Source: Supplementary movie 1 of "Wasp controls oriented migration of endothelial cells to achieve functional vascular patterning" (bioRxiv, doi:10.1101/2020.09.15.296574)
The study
The authors film blood vessels in the trunk of living, anaesthetised zebrafish embryos, track the nuclei of endothelial cells (the cells that line vessels), and ask how cell movement and division shape the vessels. They also test the actin regulator WASp by knocking down its gene, wasb, with a morpholino.

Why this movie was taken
It is the control, an embryo injected with control morpholino (MO-Ctr), filmed from 26 hours post-fertilization. Lifeact-GFP marks endothelial filamentous actin, shown inverted (black on pale grey); NLS-mCherry marks endothelial nuclei (red). One panel, a spinning-disc confocal time-lapse, with dorsal at the top. The vessels followed are the intersegmental vessels, which start as sprouts from the dorsal aorta. The printed clock runs from 0 to 1070 min, about 10 min per frame over 108 frames. Scale bar 25 µm. The treatment is not printed in the frames; it comes from the caption.

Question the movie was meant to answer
How do endothelial cells and the vessels they form behave in the trunk during this period?

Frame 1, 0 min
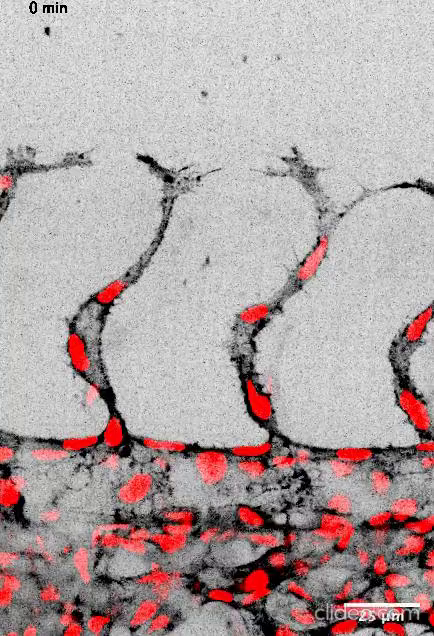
The endothelium of the zebrafish trunk is building its first segmental vessels. Cells leave the dorsal aorta and climb between the somites as intersegmental sprouts, each led by an actin-rich tip cell with stalk cells behind. From other work, VEGF drives this climb and Notch restrains the number of tip cells. Neighbouring tips then fuse into the dorsal longitudinal vessel, lumens open and blood flows. Later, sprouts from the cardinal vein join some of these vessels and turn them into veins. Cell number in each vessel depends on migration in or out and on division, so the nuclei are tracked while Lifeact reports the actin used for protrusion and junctions. This control embryo gives the baseline for the wasb knockdown.

At 26 hpf the climb is nearly complete, but the network is still open. The two central tips have reached the dorsal level and splay sideways with fine filopodia, still unconnected to each other, while a thin actin-rich strand already runs from the second sprout toward its neighbour. Only three or four nuclei occupy each central sprout, mostly in its lower half, leaving long nucleus-free processes above. Flattened nuclei line the aortic roof, a possible source of more cells. Paler stretches between actin-rich edges may be early lumen, but this frame cannot establish perfusion.

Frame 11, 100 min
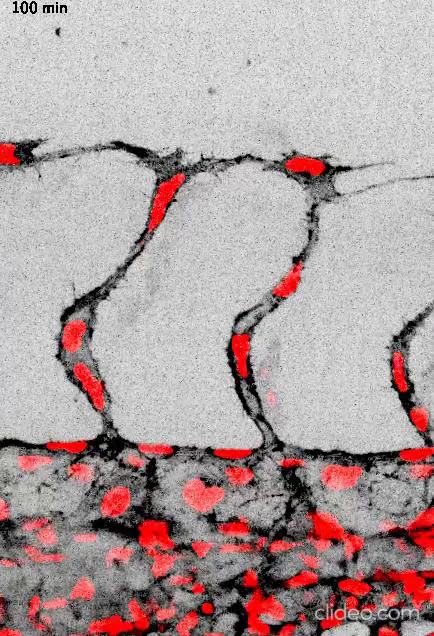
Endothelial cells are now joining the sprouts into a network while their bodies climb into the processes laid down ahead of them. Filopodia bridged the two central tips with a thin strand by about 20 min, and the more anterior or posterior neighbour joined by about 30 min; these links then gained Lifeact and thickened, probably as junctions matured. The link on the far side of the second sprout remains thin.

In that sprout, the leading nucleus rose about 30 µm and, by 70 min, lay along the forming dorsal longitudinal vessel. The cells below followed, the lowest moving mainly after 80 min. In its neighbour, the leading nucleus climbed to just below the dorsal branch, and the basal nucleus left the aortic junction between 80 and 100 min. I see no division in these two sprouts, so migration alone is redistributing their nuclei. A third sprout, only partly in view, does add a cell: one of its endothelial cells rounds up, its NLS-mCherry spreads at 60 min and two daughters lie along the sprout by 70–80 min. Clearer paired actin edges, now reaching the second sprout's base, suggest lumen formation, but flow remains undemonstrated.

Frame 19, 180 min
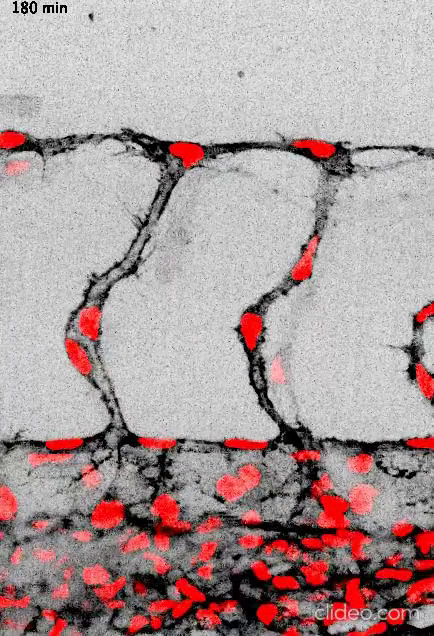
A second sprout has probably grown from the cardinal vein to the second central vessel, which could begin its remodelling from an artery-fed vessel into a vein. The actin-rich column already crossing the aorta sent filopodia above the aortic roof at 140–150 min and met the vessel's base by 170–180 min. Behind this tip, a large nucleus stretched upward after 150 min, probably as its cell body followed. The frames cannot show whether junctions or lumens have joined.

The first central vessel supplied its leading cell to the dorsal vessel: its nucleus reached the branch by 110 min and then turned along it. Its paired actin edges now extend to the dorsal branch, consistent with a lengthening lumen. The second vessel's basal gap has instead narrowed, so the lumen suggested earlier was not stably open, if present.

The remaining nuclei rise more slowly, without division in either central vessel. Dorsal links continue to thicken.

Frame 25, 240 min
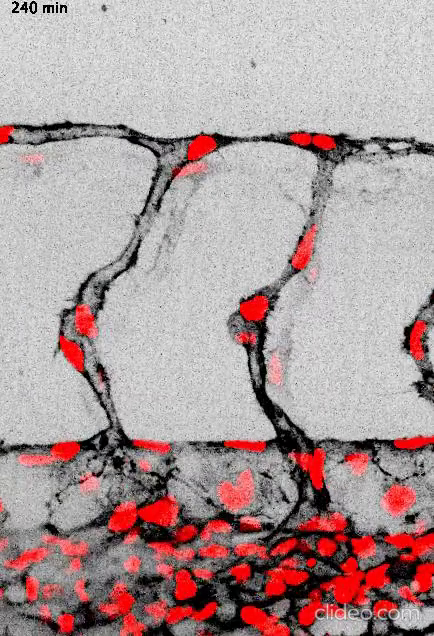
The venous sprout is now moving its cell body toward the second central vessel, as expected if the vessel is to become a vein. From other work, however, venous sprouts link to most primary vessels whatever their later identity, and the outcome depends on which root is kept [PMC6737902]. Its Lifeact-rich column thickens, and the large nucleus behind it narrows after 200 min, climbs, and lies elongated just below the aortic roof by 240 min. Actin runs continuously into the vessel base, but a shared lumen is not shown.

The endothelial cell at the top of this vessel divides, the first division seen in these two vessels: its nucleus rounds up, NLS-mCherry spreads through the cell at 220 min, as expected after nuclear-envelope breakdown, and two daughters appear by 230 min. Division now adds to migration in supplying the dorsal vessel.

Paired actin edges widen along the anterior dorsal link and reappear in the second vessel's lower half, suggesting lumen expansion. Small nuclear signals there from 220 min, then in a bulge beside the middle nucleus, could be a blood cell entering or a displaced endothelial nucleus. The first vessel's two lower nuclei barely move.

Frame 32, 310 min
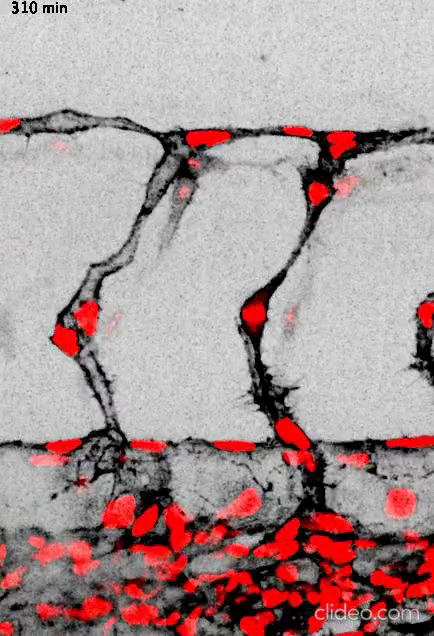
The venous sprout now delivers a cell body into the second central vessel, making venous remodelling more likely. Its large nucleus first drops back toward the cardinal vein by 260 min, so the climb in my last note was not steady. It then stretches upward and, between 300 and 310 min, passes the aortic roof into the vessel base. Ahead of it, new filopodia and denser Lifeact suggest active invasion, perhaps along the existing wall.

Higher in this vessel, the endothelial cell that had been climbing rounds up by 280 min, its NLS-mCherry spreads at 290 min, and daughters separate along the vessel by 300 min. The upper one joins the dorsal junction. The middle cell's NLS-mCherry spreads from 300 min, so it is probably entering mitosis too.

Paired actin edges narrow beside the dividing cells, suggesting any lumen there has closed, but widen near the top of the first vessel, whose two lower nuclei hardly move. Behind that top, a fainter out-of-focus vessel, probably the segmental vessel of the other side, reaches the dorsal level; its tip cell spreads long processes along the midline by 290–300 min. The second vessel's bulge is gone by 300 min, its identity unresolved.

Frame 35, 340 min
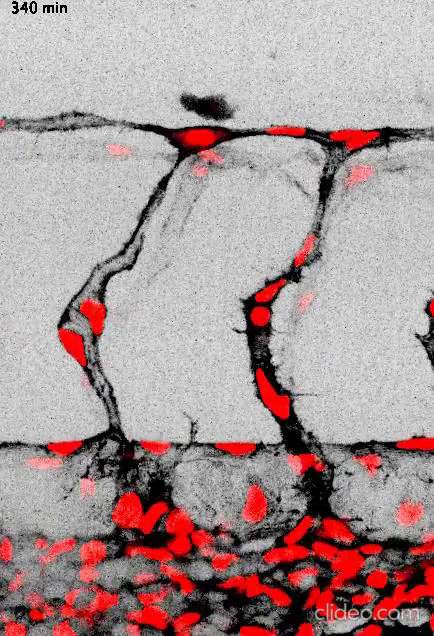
The venous-derived endothelial cell is now moving up inside the second central vessel, which makes this a transfer of a cell and not only contact by protrusions. Its nucleus clears the aortic roof by 320 min and bends and stretches along the vessel's lower half by 340 min, with the Lifeact-rich column still continuous to the vein below.

The middle cell completes its division: two daughters are present by 320 min, and the upper one then elongates. The lower daughter of the preceding division instead slides ventrally toward them, so movement here is not uniformly dorsal, perhaps as cells respace after dividing.

At the top of the first vessel, the dorsal cell's NLS-mCherry spreads at 340 min, suggesting it is entering mitosis. The paired actin edges below it had already narrowed by 330 min, so the apparent lumen may be closing beside a dividing cell again. Next to this vessel, filopodia emerge above the aortic roof at 330–340 min, possibly from another venous sprout.

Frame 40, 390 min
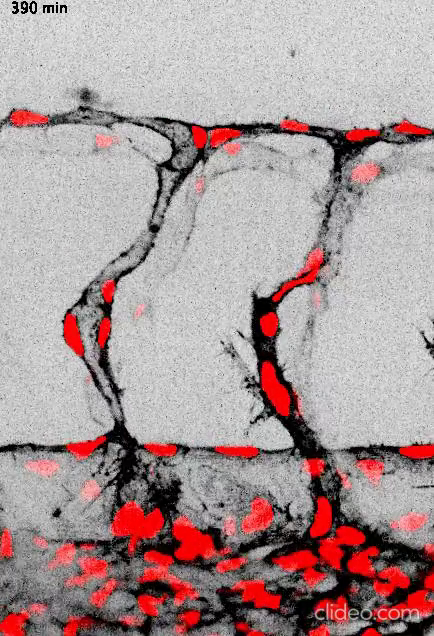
The first central vessel gains endothelial cells by division and regains paired actin edges soon afterward, supporting reversible narrowing of a probable lumen around mitosis. Its dorsal cell has two daughters along the dorsal vessel by 360 min. The upper of its two lower cells then spreads NLS-mCherry at 370 min, and daughters separate lengthwise by 380 min. The lower segment tightens during this division; by 390 min paired edges reappear there and widen at the dorsal branch, perhaps as pressure or junction remodelling reopens space.

In the second vessel, the venous-derived nucleus stays in the lower half while its segment sends branched filopodia sideways from 370 min. A second elongated nucleus turns upright in the venous column by 380 min, so another cell is probably following.

An aortic endothelial nucleus stretches toward the first vessel's base by 390 min, possibly preparing to enter. The nearby filopodia above the aortic roof retract by 360 min, so that possible venous sprout made no lasting contact there.

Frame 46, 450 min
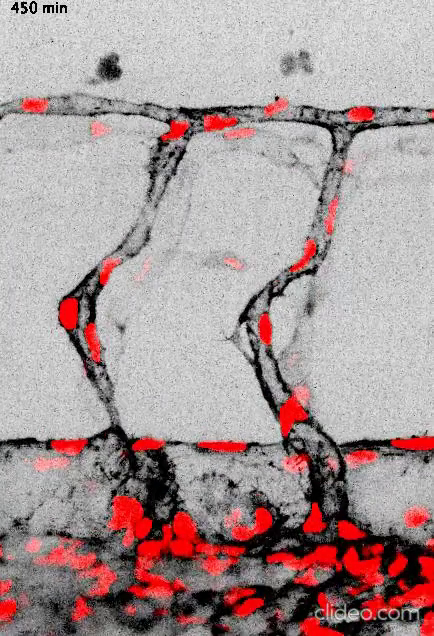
The second central vessel and its venous root are probably opening into one continuous tube, a step toward conversion to a vein. It does not settle the matter, because in other work lumenised three-way links between aorta, vein and vessel also form where the vessel stays arterial, and only loss of one root decides [PMC6737902]. From 410 min the dense Lifeact in its lower half resolves into paired edges, briefly enclosing side gaps at the bend, and most lateral filopodia withdraw. By 430–450 min the venous column widens across the aortic roof with edges running into the vessel, consistent with protrusive cells settling into a junction-bounded wall. Flow, and whether the aortic connection persists, remain unproven.

The venous-derived nucleus slips back toward this base; a second nucleus appears beside it at 410 min, either a daughter or an overlapping neighbour, as I saw no clear mitotic NLS-mCherry spread. Higher up, closely apposed nuclei separate, the upper climbing.

Two expected entries did not occur: the following venous nucleus falls back by 410 min, and the aortic nucleus beside the first vessel, after edging closer until 430 min, retreats and flattens by 450 min. Paired edges now run along much of the dorsal vessel, suggesting widespread lumen opening.

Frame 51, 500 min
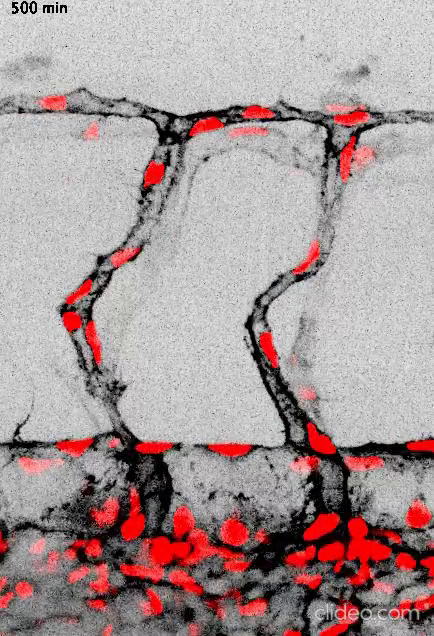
The endothelium of the first central vessel gains another cell by dividing in place. The large cell at its bend spreads NLS-mCherry at 460 min, and by 480 min daughters separate along the vessel. The paired edges below then widen, again suggesting that lumen space returns after mitosis. From above, a cell leaves the dorsal junction and moves ventrally, its nucleus well inside the vessel by 500 min. The dorsal vessel can therefore return cells as well as receive them, while the second vessel's upper cell climbs to its dorsal junction.

The venous-derived cell retreats further, its nucleus shifting to the vein-facing wall by 480 min and reaching the aortic roof by 500 min. Its paler neighbour stays behind in a faint vessel, so it was probably in another plane, not a daughter. The venous column briefly closes into dense Lifeact at 470 min, then paired edges reappear, so the tube is not yet stable. The side gaps at the bend also close as the wall consolidates.

Below the first vessel, another venous column shows paired edges and a stretched nucleus, possibly a second venous connection forming.

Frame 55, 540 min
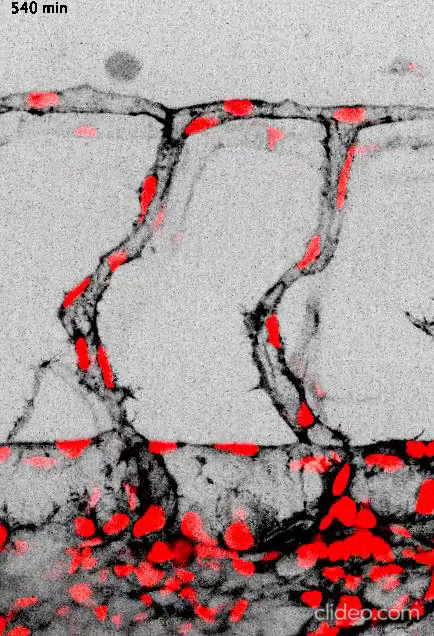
The venous-derived endothelial cell divides across the aortic roof, placing one daughter in the second central vessel and the other in its venous root. Its nucleus slips below the roof at 510 min, while faint NLS-mCherry appears in the vessel above; the signal spreads through the cell by 520 min, and two daughters lie along the axis by 530 min. Venous endothelium can thus add to the vessel by division as well as entry. The lower segment collapses into dense Lifeact during mitosis and regains paired edges by 540 min, repeating the earlier pattern. The venous column, however, is dense again, so a continuous open tube is not established. The base now forks, with the arterial root still attached.

Two other cells divide at the same time. An aortic-roof cell nearby leaves daughters separating along the aorta by 530 min, and a venous cell beneath the first vessel turns Lifeact-dense with NLS-mCherry spread at 510–520 min and gives two nuclei by 530 min.

In the first vessel, the upper cell and the two below the bend move ventrally, and the second vessel's uppermost cell turns downward too, perhaps migrating against early blood flow, which is not visible here. A long protrusion beside the first vessel elongates from the aortic roof without a clear lasting contact.

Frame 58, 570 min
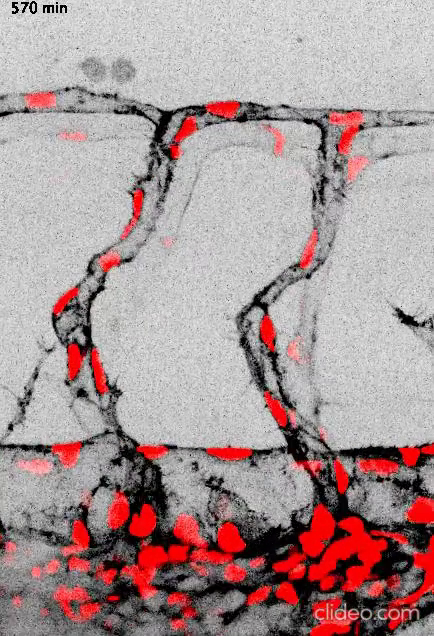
The second central vessel is consolidating its connection to the vein, while its two venous-derived daughters take separate paths. The upper daughter spans the tube at 550 min, then flattens along one wall and climbs slightly by 570 min, as expected of a cell settling into a vessel lining. The lower daughter drops into the crowded venous nuclei by 550 min; the slender nucleus back near the aortic roof at 570 min could be this cell or a follower. Paired actin edges reappear in the venous column, and the forked base draws into one oblique root, so the arterial connection may be weakening, though its loss is not shown.

At this vessel's top, the stretched nucleus shortens and returns to the dorsal junction, so the downward turn I described was not sustained. In the first vessel, a dorsal cell bends its nucleus into the junction while a faint nuclear signal lies beside the vessel below it; it could be endothelial or blood, but it overlaps the faint vessel behind and may belong to that one. The nuclei around the bend barely move.

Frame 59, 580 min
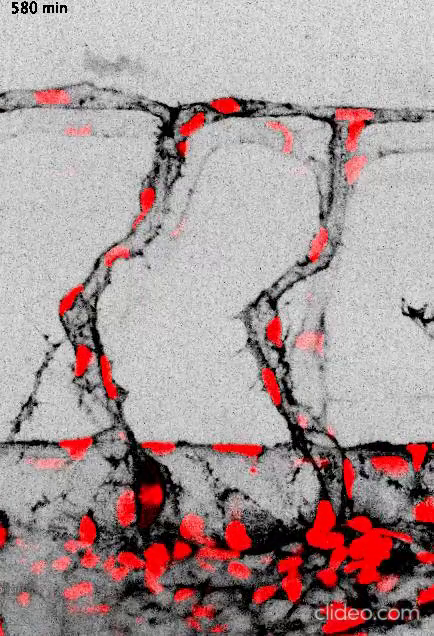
A venous endothelial cell is dividing in the column beneath the first central vessel, which could supply cells for a second venous connection. Its nucleus lay low in the column at 570 min. By 580 min the cell is a Lifeact-rich spindle reaching up to the aortic roof, with NLS-mCherry spread faintly through it and a bright band across its middle. The band is probably the metaphase plate, with mCherry retained on the chromosomes. It lies across the column, so daughters should separate along the axis, one toward the vessel base, though separation has not happened yet. Actin runs continuously from this cell into the base, but a shared lumen is not shown.

In the second vessel, the upper venous-derived daughter climbs further along its wall, while the slender nucleus near the aortic roof holds its place. The actin edges beneath them splay apart again, so the single oblique root I described was not stable; the gap could be lumen or two separate roots.

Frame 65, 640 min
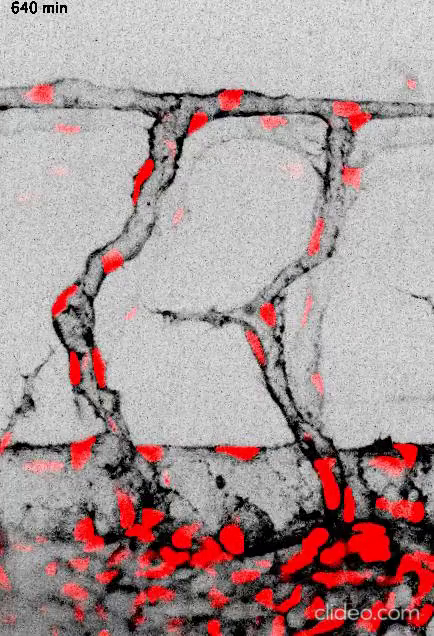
The venous endothelium keeps sending cells dorsally, but entry remains a back-and-forth process. Beneath the first central vessel, mitosis finishes along the column as predicted: chromosome masses part at 590 min and the upper daughter reaches just below the aortic roof by 600 min. It then drops back toward the vein from 620 min, so this division has not yet supplied the vessel.

At the second vessel, a large venous nucleus climbs to the aortic roof by 630 min, then slips slightly, while the slender nucleus sinks beside it. Paired edges open widely at 610–620 min and narrow again as the climbing cell enters, perhaps because its body fills the space.

This vessel also extends an actin-rich side sprout from its bend, advancing about 25 µm toward the first vessel between 590 and 640 min. The venous-derived daughter climbs beneath it, but no nucleus enters, so which cell makes it is uncertain. The bend probably lies at the horizontal myoseptum, where other work finds venous sprouts delivering lymphatic precursors, occasionally from vessels already remodelled into veins [PMC6737902], so this could be a lymphatic offshoot as well as a vessel branch. Meanwhile, the first vessel's upper half forms a more even tube, consistent with a stabilising lumen.

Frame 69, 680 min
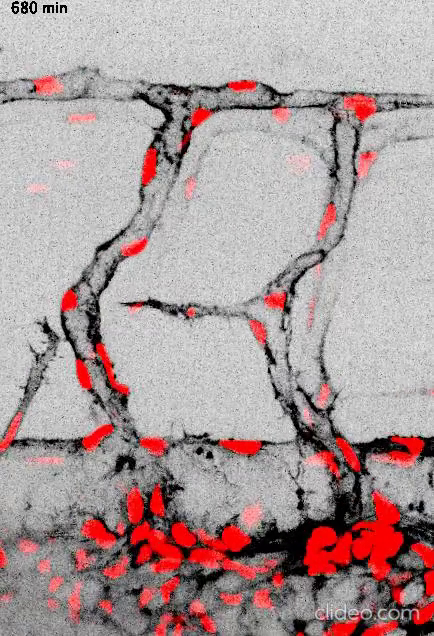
The venous endothelium resumes its climb into the second central vessel, and the cell that lagged now leads. The slender nucleus I saw sinking passes its large neighbour and reaches the aortic roof by 670 min, while the larger one thins and bends along the opposite wall. Paired actin edges open between and below them by 680 min, consistent with two cells spreading around a shared lumen, though flow is not shown.

Beside the first vessel, the aortic-roof protrusion becomes a true cellular sprout: it thickens, an elongated nucleus that appeared at its base at 640 min rises within it, and a filopodia-rich tip nears the vessel. Its root lies at the edge of the field, so an aortic or a venous origin cannot be settled. An aortic nucleus also tilts upward at that vessel's base, so arterial entry may be starting again. The venous cells below stay low.

The second vessel's side sprout lengthens further. The tiny nuclear signal midway along it at 680 min is too small to identify as an entering cell, and the one at its tip probably belongs to another plane.

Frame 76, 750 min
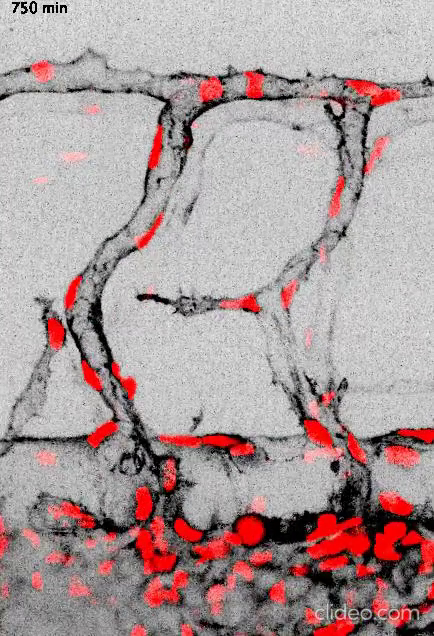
The endothelium of the second central vessel now moves a cell into its side sprout. The venous-derived daughter beneath the bend reaches the sprout's base by 720 min and lies inside it by 750 min, while the neighbouring nucleus shifts dorsally. The sprout's tip has stopped advancing and draws back slightly, so the cell body follows a protrusion already laid down, as in the first sprouts.

Beside the first vessel, the aortic-roof sprout does the same faster: its nucleus climbs nearly to the tip by 720–730 min, then stalls against the vessel wall, with fewer filopodia. Contact is probable, a shared lumen unproven.

Beneath that vessel, a venous nucleus stretches to the aortic roof by 700 min but lies just below it at 750 min, although dense Lifeact now links column and base, strengthening the case for a second venous connection. On the aortic roof, NLS-mCherry spreads at 730–740 min and two nuclei follow, probably a division.

At the second vessel's base, the larger venous nucleus regains the lead, so the overtaking I described was temporary. The first vessel's uppermost right-hand cell joins the widening dorsal vessel.

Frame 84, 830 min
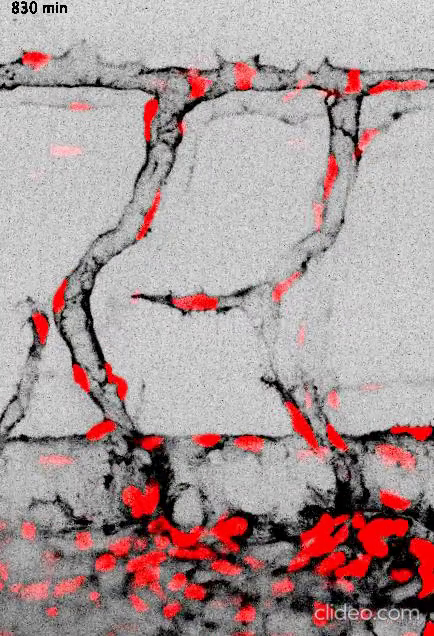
The second central vessel redistributes its cells, leaving its lower half thinly covered. The venous-derived daughter slides from the side sprout's base to its middle by about 810 min, although the tip barely advances, while nuclei in the upper half move dorsally until about 790 min. From about 730 min Lifeact declines along this whole vessel, to roughly a third in both halves by 800–830 min, while the first vessel keeps about 60%. Between the bend and the venous cells only a faint, nucleus-free wall remains. This weakens my earlier case for a stable open tube to the vein. Thinning or partial collapse could explain it, but because the upper half fades too and still keeps its paired edges, the vessel sinking out of focus may contribute. Below, the larger venous cell stretches upward behind a filopodial, actin-rich tip by 820–830 min, perhaps to reline this segment.

On the aortic roof, the probable daughters spread apart, and one reaches the first vessel's base without entering it. The venous cell beneath falls back by 800 min, though its column stays Lifeact-dense. A rounded venous cell gives way to two smaller nuclei at 790 min, probably by division. The aortic-roof sprout remains stalled at the vessel wall.

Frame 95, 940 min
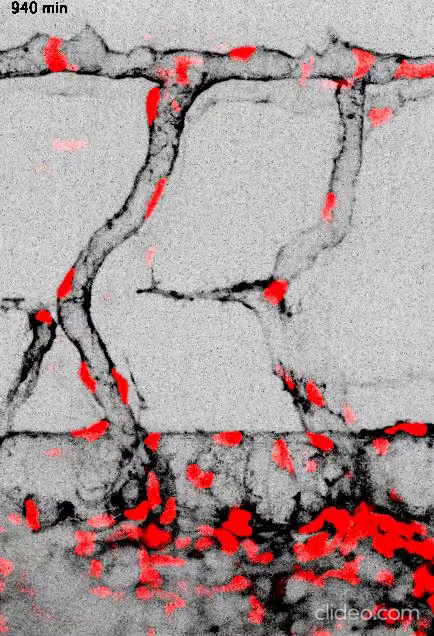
The venous endothelium at the second central vessel adds a cell by dividing rather than by advancing. The leading venous cell stretches behind its filopodial tip until 880 min. At 890 min it becomes a Lifeact-dense column with NLS-mCherry spread through it, as after nuclear-envelope breakdown, and by 900 min two compact daughters lie along its axis. By 940 min the upper one sits at the tip while the lower has settled at the aortic roof, and the follower climbs alongside. The tip itself barely advances, so the faint, nucleus-free segment above is not relined, although thin actin strands cross it.

The side sprout loses its cell: its nucleus slides back from 850 min and has left the sprout by 900 min, leaving a thinner process and one visible nucleus at the bend. Perhaps, with no partner contact, its cell rejoins the parent vessel. The nuclei above the bend also slip ventrally at about 890 min.

The first vessel keeps its calibre and its nuclei hardly move, as expected of a stabilised tube, while venous nuclei beneath it stretch without entering. The aortic cell at its base probably divides, with NLS-mCherry spread at 830–840 min; one nucleus stays at the roof and another moves onto the aortic side wall. Farther along, another aortic nucleus leaves the roof ventrally after 900 min.

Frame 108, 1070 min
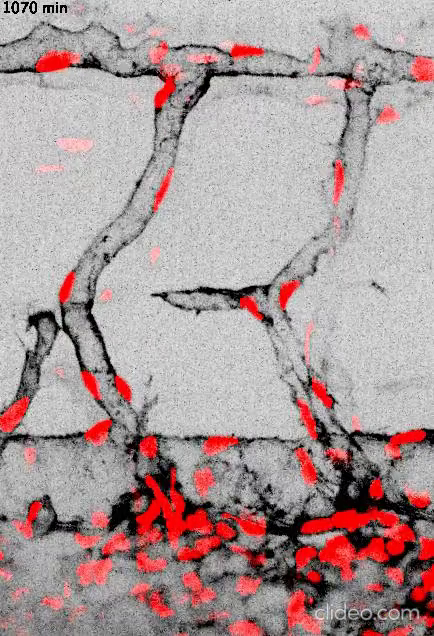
The venous endothelium now relines the second central vessel, rejoining its upper half to the vein and strengthening the case for conversion to a vein. After lingering behind their tip, the venous cells advance abruptly. By 980 min two nuclei lie end to end while paired actin edges bridge the faint segment, and by 1000 min the leading nucleus, probably the upper daughter, sits just below the bend. Lifeact in this segment rises about threefold while the upper half stays faint, so arriving cells explain it better than a return to focus; it declines again by 1070 min. Two more nuclei then settle on opposite sides above the aortic roof, the lower after a brief dip. Edges at the base still splay, and flow and loss of the arterial root remain unproven.

The side sprout shortens slightly but opens from a single strand into a blind pocket, first near its base at 970–980 min, as the segment below reopens, and toward its tip by 1030 min, consistent with lumen extending from its parent.

The aortic-roof sprout loses its tip nucleus, which stays compact there until 1010 min and is gone at 1020 min. A much larger nucleus enters the sprout's base from the edge of the field at 1040 min and climbs, so it is probably a second cell and not the first one retreating; the first may have died or left the plane. The first vessel holds its calibre and nuclei, while venous cells beneath still stretch without entering.

